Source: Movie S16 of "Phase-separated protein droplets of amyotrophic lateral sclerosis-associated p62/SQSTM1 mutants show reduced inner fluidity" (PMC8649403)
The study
P62 gathers into micrometre-sized bodies in cells. The authors express wild-type p62 or mutants linked to ALS, frontotemporal degeneration or Paget's disease of bone, and compare partner binding, stress signalling, autophagic turnover and the properties of these bodies.

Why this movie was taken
It belongs to a fluorescence recovery after photobleaching (FRAP) series, one movie per p62 variant; this one is the P348L mutant (ALS/FTD-related). Huh-1 human liver cancer cells were transfected with GFP-p62 for about 24 h. The single grey channel is GFP, reporting where tagged p62 is. The view is a close-up of one p62-positive structure. In this series the central portion of the structure was bleached with a 488 nm laser; the exact frame of bleaching is not stated. The printed clock runs from 0 to 20 min, and about 62 of the 122 frames are distinct, so roughly 20 s per distinct frame. Scale bar 1 µm.

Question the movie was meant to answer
After part of the p62-positive structure is bleached, does its GFP signal change over time, and if so where, how fast and how far?

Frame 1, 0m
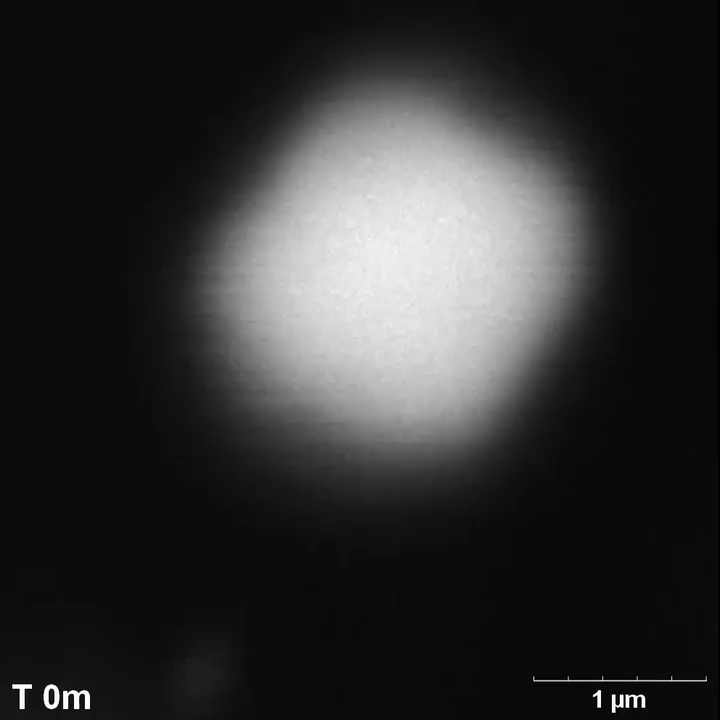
GFP-p62 carrying P348L has gathered into a single dense body about 2 µm across in this Huh-1 cell. p62 is an autophagy receptor: its PB1 domain links molecules into polymers, its UBA domain binds ubiquitin chains, and its LIR motif binds LC3 on forming autophagosomes. From other work, p62 polymers crosslinked by polyubiquitin condense into bodies that exchange p62 slowly and need both PB1 and UBA to form [PMC5939046]. Wild-type bodies also hold KEAP1, the partner that restrains the stress factor NRF2. Proline 348 lies in the KEAP1-binding motif, just past the LIR, and P348L lost KEAP1 binding in pull-downs from other cells [PMC5062946]. So this body may hold little KEAP1, unless endogenous p62 brings it in, while its PB1 and UBA domains are intact in sequence.

The body appears unbleached: GFP fills it without a dark centre, the middle roughly a quarter brighter than the zone near the rim, as expected of a compact, filled structure blurred at its edges. The surrounding cytosol is nearly dark, so most detectable p62 here is condensed, though a much fainter patch nearby may be a smaller or out-of-focus body. The outline is rounded but slightly angular, which alone cannot separate liquid from gel.

Bleaching will destroy GFP in the centre without removing p62. Any return of signal must then come from unbleached molecules moving in from the rim, from other depths or from the cytosol, reporting how tightly the network holds them.

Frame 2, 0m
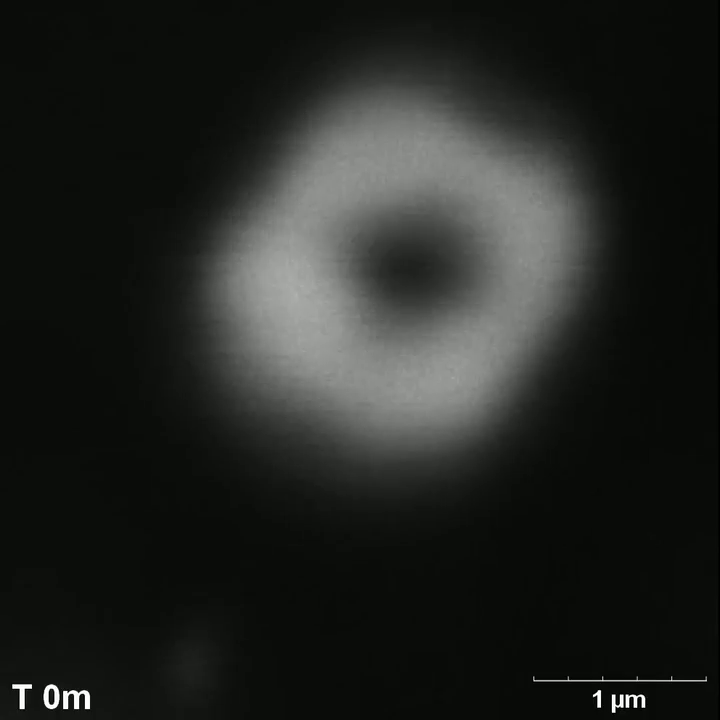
The laser has now destroyed GFP in the centre of the body, leaving a dark core a little under 1 µm across inside a continuous fluorescent shell. The p62 there is presumably still present but no longer fluorescent, and the body's outer contour is unchanged, so the scaffold has kept its size and shape.

The core is still clearly dark, so P348L p62 did not mix across the body between the bleach and this image, at most about 20 s. Freely diffusing protein would cross this distance in well under a second, so most molecules are probably held by PB1 filaments and ubiquitin crosslinks.

The shell has also lost roughly a third of its signal and is brightest on the side farthest from the hole. Laser light spreading beyond the target is the likeliest cause, though some exchange of bleached and unbleached p62 during the bleach would look similar. Recovery should therefore be judged against this dimmer shell.

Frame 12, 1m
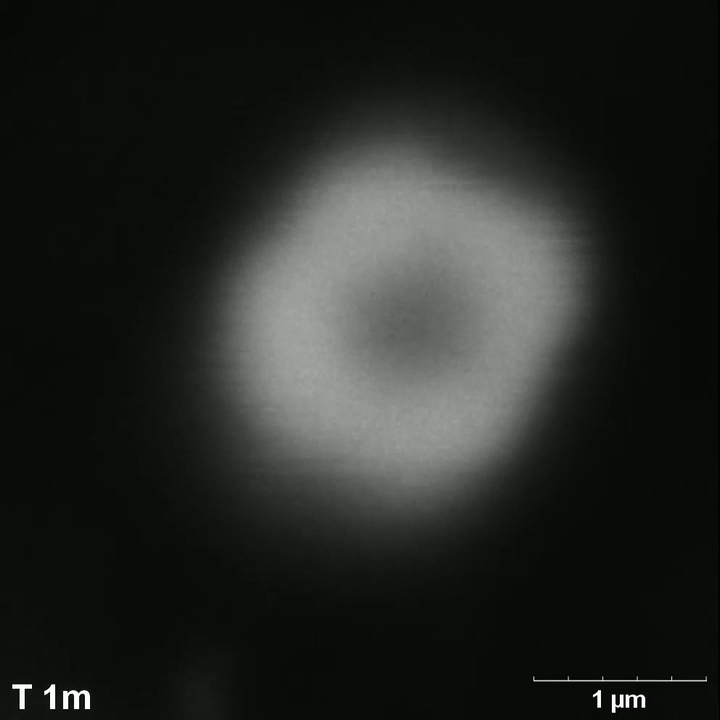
P348L p62 is mobile inside the body: within one to two minutes of the bleach, fluorescent molecules have refilled the core from about a fifth to nearly two thirds of the shell's brightness. The rise is progressive and already slowing, with each step smaller than the first. The hole grows shallower and its edge softens while its middle stays dimmest, as expected if p62 moves inward from the shell.

The shell has become more even, which suggests p62 is also redistributing around it. It has not paid for the core's gain: exchange confined to this plane should have dimmed the shell by several percent, yet it is about 5% brighter and the signal of the whole section has risen by 7 to 10%. The body's edge is no sharper, so refocusing is not the obvious cause. Some unbleached p62 has therefore probably arrived from above or below the focal plane or from the cytosol, and the movie cannot say which.

Refilling is far slower than free diffusion. Probably PB1 and ubiquitin contacts repeatedly break and re-form, so p62 is held transiently rather than locked in place. The body drifts yet keeps its angular outline, so internal exchange is occurring without obvious rounding.

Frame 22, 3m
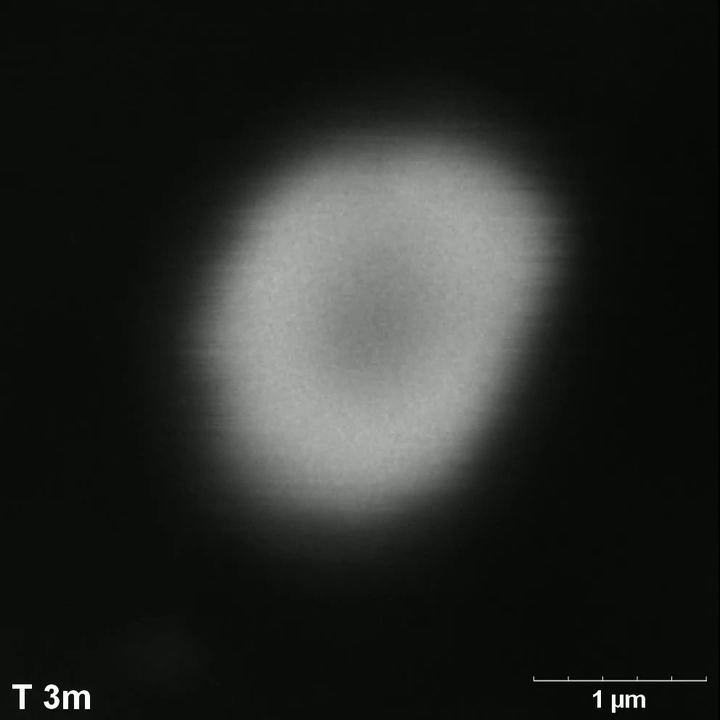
P348L p62 keeps refilling the bleached core, but more slowly: the core has risen from somewhat over half to roughly three quarters of the shell's brightness, a smaller gain than in the first minute or so. Slowing is expected as the difference between core and shell shrinks. It could also mean that a more tightly bound fraction exchanges slowly, and the curve cannot yet separate these. The remaining hole is shallow and blurred, still dimmest in its middle, which supports p62 moving inward from the shell.

The shell brightens by about 10% as the core fills, so the core is not simply borrowing from the shell in this plane. Unbleached p62 from other depths or from the cytosol is probably adding to both, though the body's edge also sharpens over this interval and better focus could supply part of the rise.

The body's outline has shifted from angular to a smoother oval, so the earlier impression of a fixed contour needs softening. Slow relaxation is possible, but the drifting body may simply have turned, presenting a different cross-section.

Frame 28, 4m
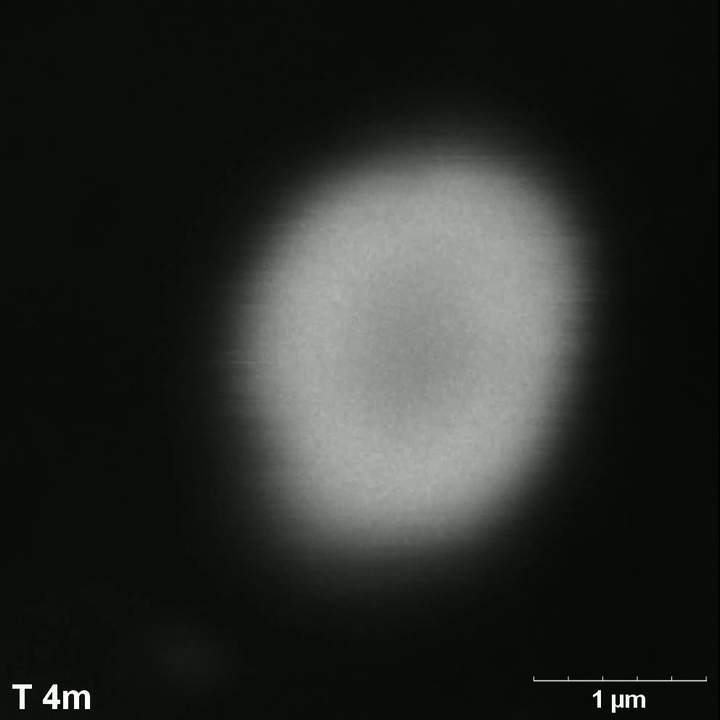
P348L p62 continues to even out within the body, and the core now reaches roughly four fifths or slightly more of the shell's brightness, up from about three quarters. The gain is modest but builds across the interval rather than flickering, so exchange has slowed without stopping. The remaining dip is broad, with no sharp border, as expected when unbleached molecules work inward through contacts that let go and re-form. The shell holds its brightness, so the hole is closing because the core is gaining signal, not because the shell is fading.

At least most of the core p62 is therefore exchangeable over minutes. Whether the last fifth is a tightly held fraction or simply slow to arrive remains open.

The outline became flatter on one side before returning to an oval, which weakens the earlier idea of steady relaxation and favours turning or tilting of the body. The faint neighbouring patch shifts in a similar direction, so some of the drift is probably movement of the whole cell or stage.

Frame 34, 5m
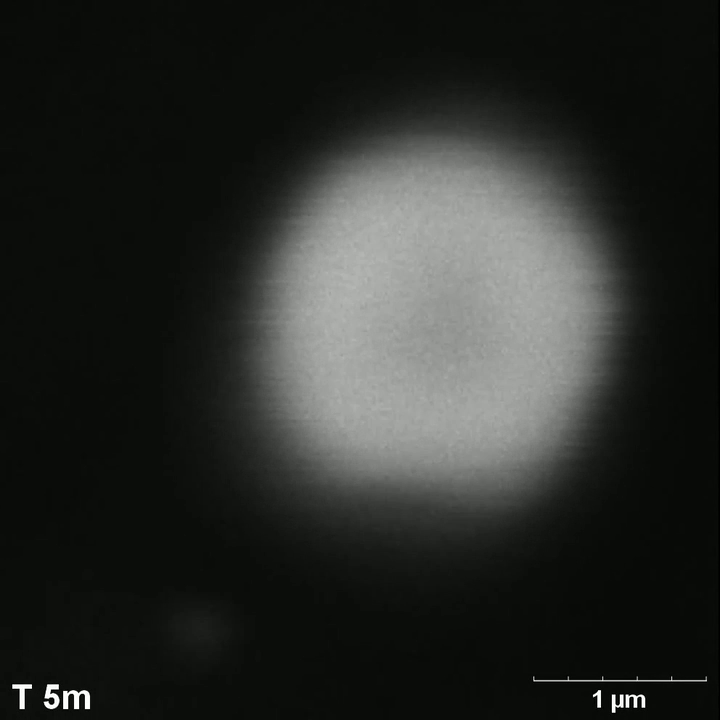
P348L p62 has nearly evened out across the body, with the core now at roughly nine tenths of the shell's brightness. The remaining dip fades steadily over the interval into a faint, diffuse shadow while the shell stays about as bright, so unbleached p62 is still entering the core through contacts that release and re-form. A little over a third of the gap left a minute ago has closed, so at least part of that last fifth was slow to arrive rather than permanently held. Any immobile pool in the core must be small.

The final gain needs some caution because the body's cross-section also changed. It shortened from an oval to a rounder profile with one flattened side, beyond which lies a dim haze, probably part of the body out of focus. The neighbouring patch also became more distinct. Tilting or a focus shift could therefore place less of the bleached core in view, and the rounder profile is not good evidence of liquid-like relaxation.

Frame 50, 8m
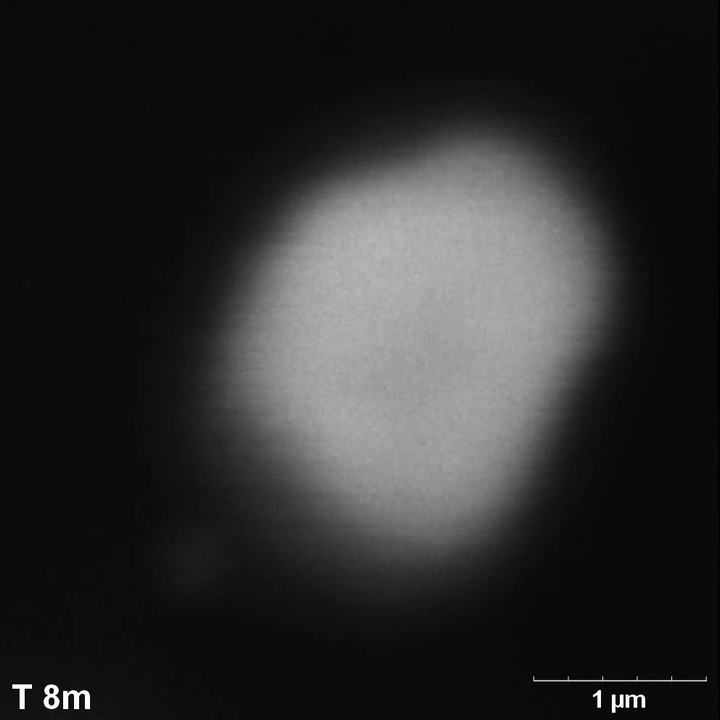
P348L p62 is now almost evenly spread through the body. The core has risen from about nine tenths to roughly 95% of the shell's brightness, leaving only a faint, diffuse shadow. Most of this gain came early and the last minute or so added little, as expected when hardly any gradient remains. The shell stays about as bright, so the flattening is not due to shell fading. An even profile is not yet a full return: before bleaching the middle was roughly a quarter brighter than the zone near the rim, and now it is only about a tenth brighter, though a changed cross-section could account for part of that.

The body's profile became angular, rounded partly, then lengthened to about 2.5 µm with a shoulder and a slight indentation on one side. Turning or a focus shift could reveal such a shape, but a free liquid droplet should look round from any angle. The body is therefore probably viscoelastic, a cluster, or being pushed by its surroundings, even while its molecules exchange.

The faint neighbouring patch moved about 0.4 µm closer to the body's centre while the body itself shifted little, so not all the motion is shared cell or stage drift. It now sits within the body's blurred margin, so this view cannot show whether the two touch, but it remains a separate spot.

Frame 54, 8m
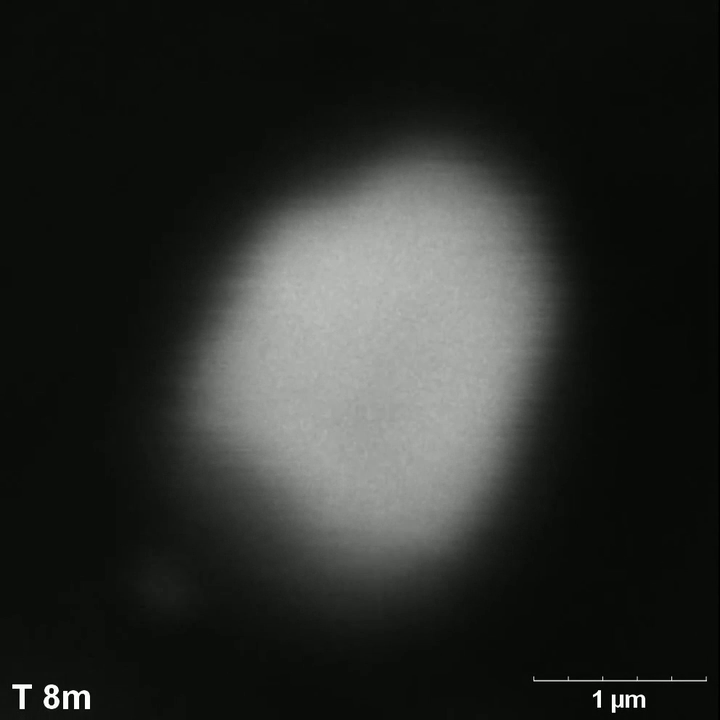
P348L p62 is close to a plateau relative to its shell: over these tens of seconds the core stays within about 5% of the shell's brightness. Core and shell both brighten by a few percent together, which focus could explain and which leaves their ratio little changed. With almost no gradient left between them, molecules can keep exchanging without changing the picture, so this does not mean that p62 has stopped moving. Nor is the recovery necessarily complete, because the middle has not regained the clear excess over the rim that it had before bleaching.

The faint remaining shadow now sits off-centre, toward the end of the body nearer the faint neighbouring patch. Turning or tilting of the body could carry a slightly dimmer region there, although uneven thickness in the focal plane would look the same, so it is not firm evidence of a trapped bleached pool.

The body narrows a little and one side smooths, while the shallow indentation on the opposite side persists. A fluid droplet free of constraint should erase such a dent, so its persistence modestly supports a viscoelastic, clustered or externally pushed body. The patch shifts in broadly the same direction, so some motion is probably shared drift.

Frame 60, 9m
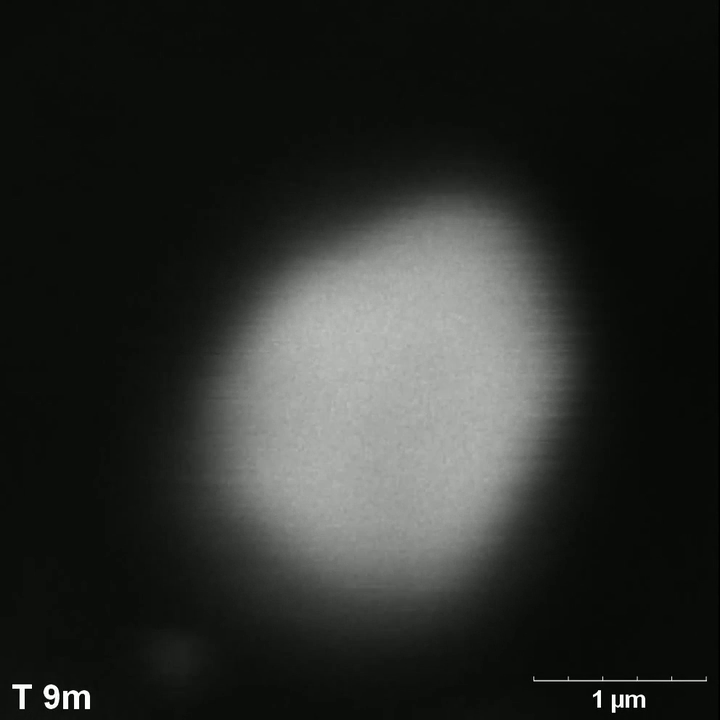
P348L p62 stays at its plateau within the body: the core remains within about 5% of the shell's brightness, and the faint shadow is now so diffuse that it barely stands out from the surrounding p62. The shell neither brightens nor fades appreciably, so there is no sign of a large net gain or loss of fluorescent p62 in this plane.

The main change is in the body's outline. The hollow beside the faint neighbouring patch fills into a rounded contour, and the shallow indentation on the flank flattens but does not vanish. This weakens my earlier use of the dent's persistence as evidence against fluidity. Slow relaxation of a viscoelastic body would fit, but so would turning or a small focus change, especially as the patch fades and returns. Body and patch move in broadly the same direction, so much of the displacement is probably shared drift.

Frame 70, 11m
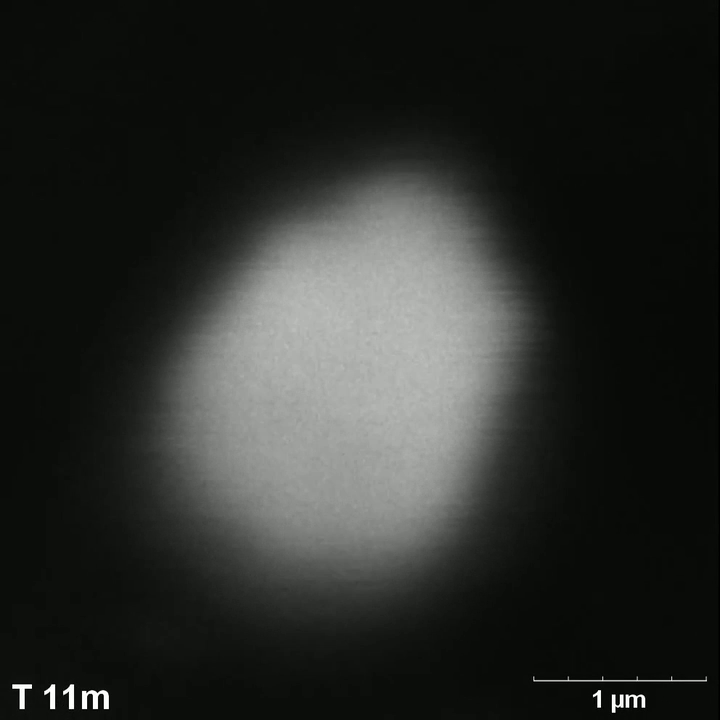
P348L p62 has now lost the last recognisable trace of the bleached core. The faint shadow disappears over this interval, and the middle of the body is as bright as much of its periphery. What remains is a shallow slope across the whole body, slightly dimmer toward the end nearer the faint patch. That end is also blurred, so it is probably thinner or tilted out of the focal plane rather than holding trapped bleached p62. Within this section, then, I see no sign of a sizeable immobile core pool. Overall brightness hardly changes, so the evening-out still does not reveal how much p62 came from the cytosol.

The dent on the flank nearly smooths away, then returns within tens of seconds. Steady surface-tension relaxation would not restore it, which weakens the slow-relaxation reading and favours turning, refocusing or pushing by the surroundings. The patch fades in and out without visible contact, consistent with focus changes.

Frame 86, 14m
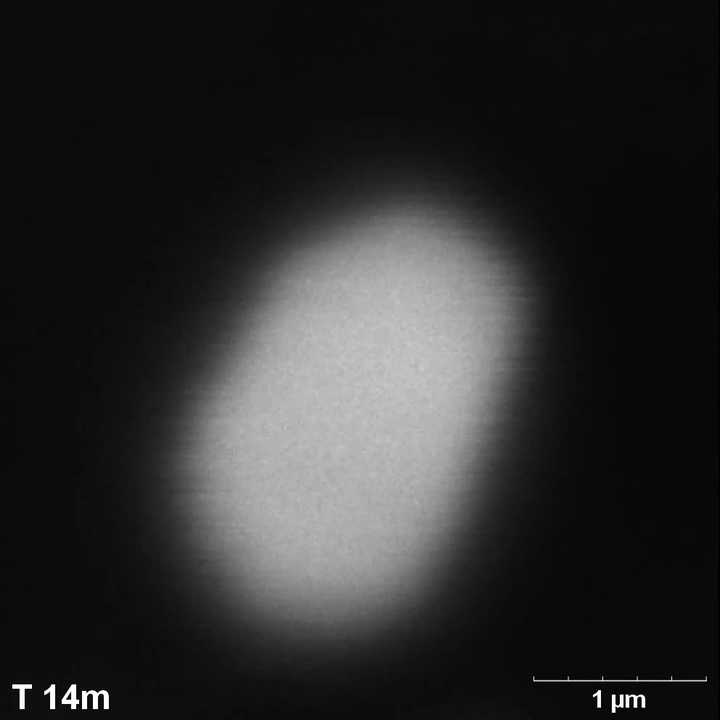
P348L p62 remains evenly mixed, and the shallow slope across the body has now largely faded. The end nearer the faint patch loses its blur and becomes almost as bright as the rest, which supports the earlier reading that it was tilted or out of focus rather than holding trapped bleached p62. The whole section is also about 6% brighter, a gain made within the first minute or so. Unbleached p62 arriving from the cytosol or from other depths could contribute, but because this comes with a sharper edge, better focus is at least as likely.

The body changes from an angular profile to a smoother oval, lengthening from about 2.25 to 2.4 µm while narrowing from about 1.8 to 1.6 µm, so its area in this plane hardly changes. Its corner rounds off, and the flank dent comes and goes before being nearly absent. Surface tension could smooth corners, but it would not lengthen a free droplet, so turning or squeezing by the surroundings is more likely. Exchange of p62 over minutes therefore still coexists with a non-spherical body, and the movie cannot separate viscoelasticity from external constraint.

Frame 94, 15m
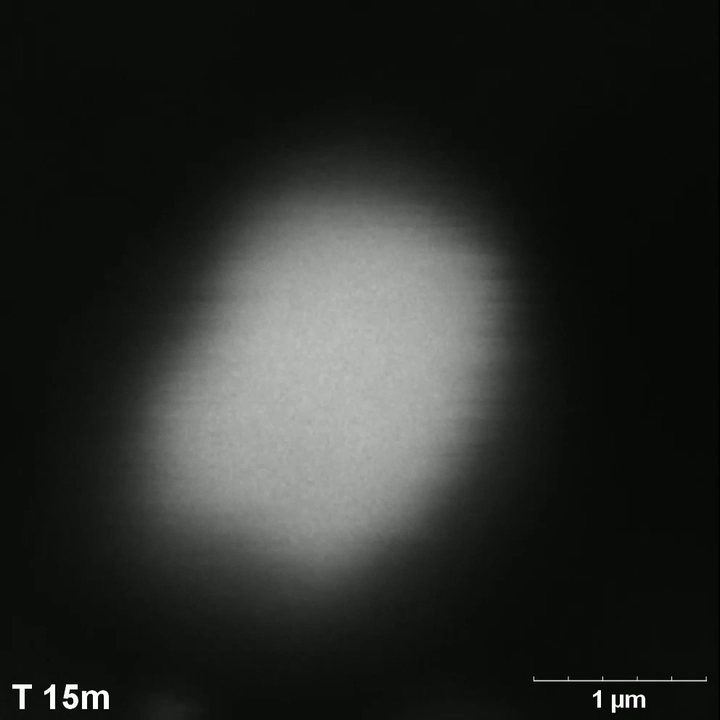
P348L p62 stays evenly mixed while the body itself moves and changes profile: no dark core returns as new cross-sections come into view, so the recovery was not confined to one favourable plane. The interior may be slightly dimmer than a minute ago, but the outer edge has softened too, so defocus explains this better than p62 leaving.

The smooth oval first leans over, its long axis swinging by roughly 10 to 20 degrees within tens of seconds. The end nearer the faint patch then loses its rounded cap and becomes shallowly hollowed with a blunt corner, while a dim haze persists beyond it. That haze suggests this part tilted out of focus rather than detaching or dissolving. The rounding seen a minute ago has therefore reversed, which further favours turning, or pushing by the surroundings, over surface-tension relaxation. The patch comes back into view at the border of the imaged area as the body moves away from that border, so it had probably drifted out of the field rather than dissolved or fused.

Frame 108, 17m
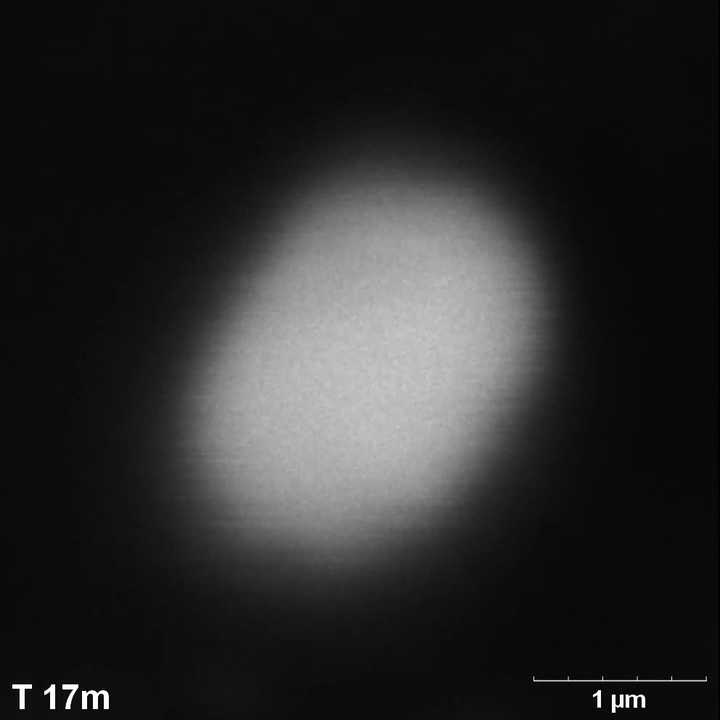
P348L p62 stays evenly mixed, with no dark core reappearing as the body again changes profile, so the recovery has held for many minutes. The body brightens slightly, undoing the dimming at 15 min and supporting defocus rather than p62 loss as its cause. New p62 could contribute, but the changing focus prevents a clear reading of net supply.

Over about a minute, the hollow at the end nearer the faint patch fills and its blunt corner rounds off. As that end sharpens, the opposite end turns hazy and a shoulder appears on its flank, then rounds again, leaving a smooth oval about 2.2 by 1.6 µm. This exchange of soft and sharp ends fits a body rocking through the focal plane better than one fusing or relaxing. The patch fades almost from view while still a fraction of a micrometre from the body's edge, so this gives no evidence of a merger. Even when smooth, the body remains elongated, so mobile p62 inside does not by itself show a freely flowing droplet.

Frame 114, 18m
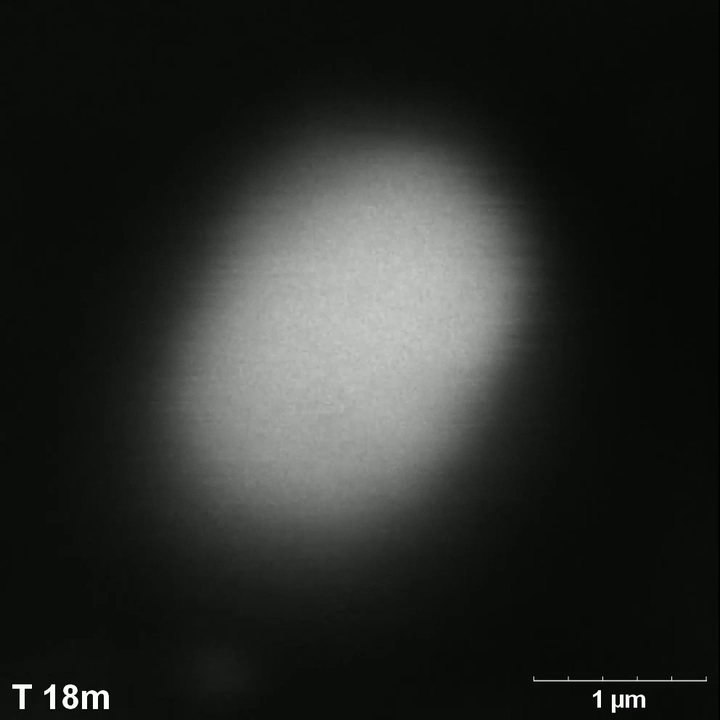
P348L p62 remains evenly mixed: no dark core reappears, and signal in the middle of the body hardly changes over these tens of seconds. With bleached and unbleached molecules already intermixed, continued exchange leaves no visible trace, so this steady plateau adds no rate but shows that the recovery is lasting.

The body shifts by about 0.2 µm, mostly in the last part of the interval, and stays an oval. The end nearer the faint patch softens into haze again, and a slight flattening with a shallow dent returns on one flank, while the patch itself comes back into view. These changes arriving together fit the body and its neighbour rocking or drifting through the focal plane, with the cytoplasm perhaps nudging them, rather than p62 being lost from that end. The reappearing patch also supports the earlier reading that it had left focus rather than merged. The returning dent again argues against simple surface-tension rounding.

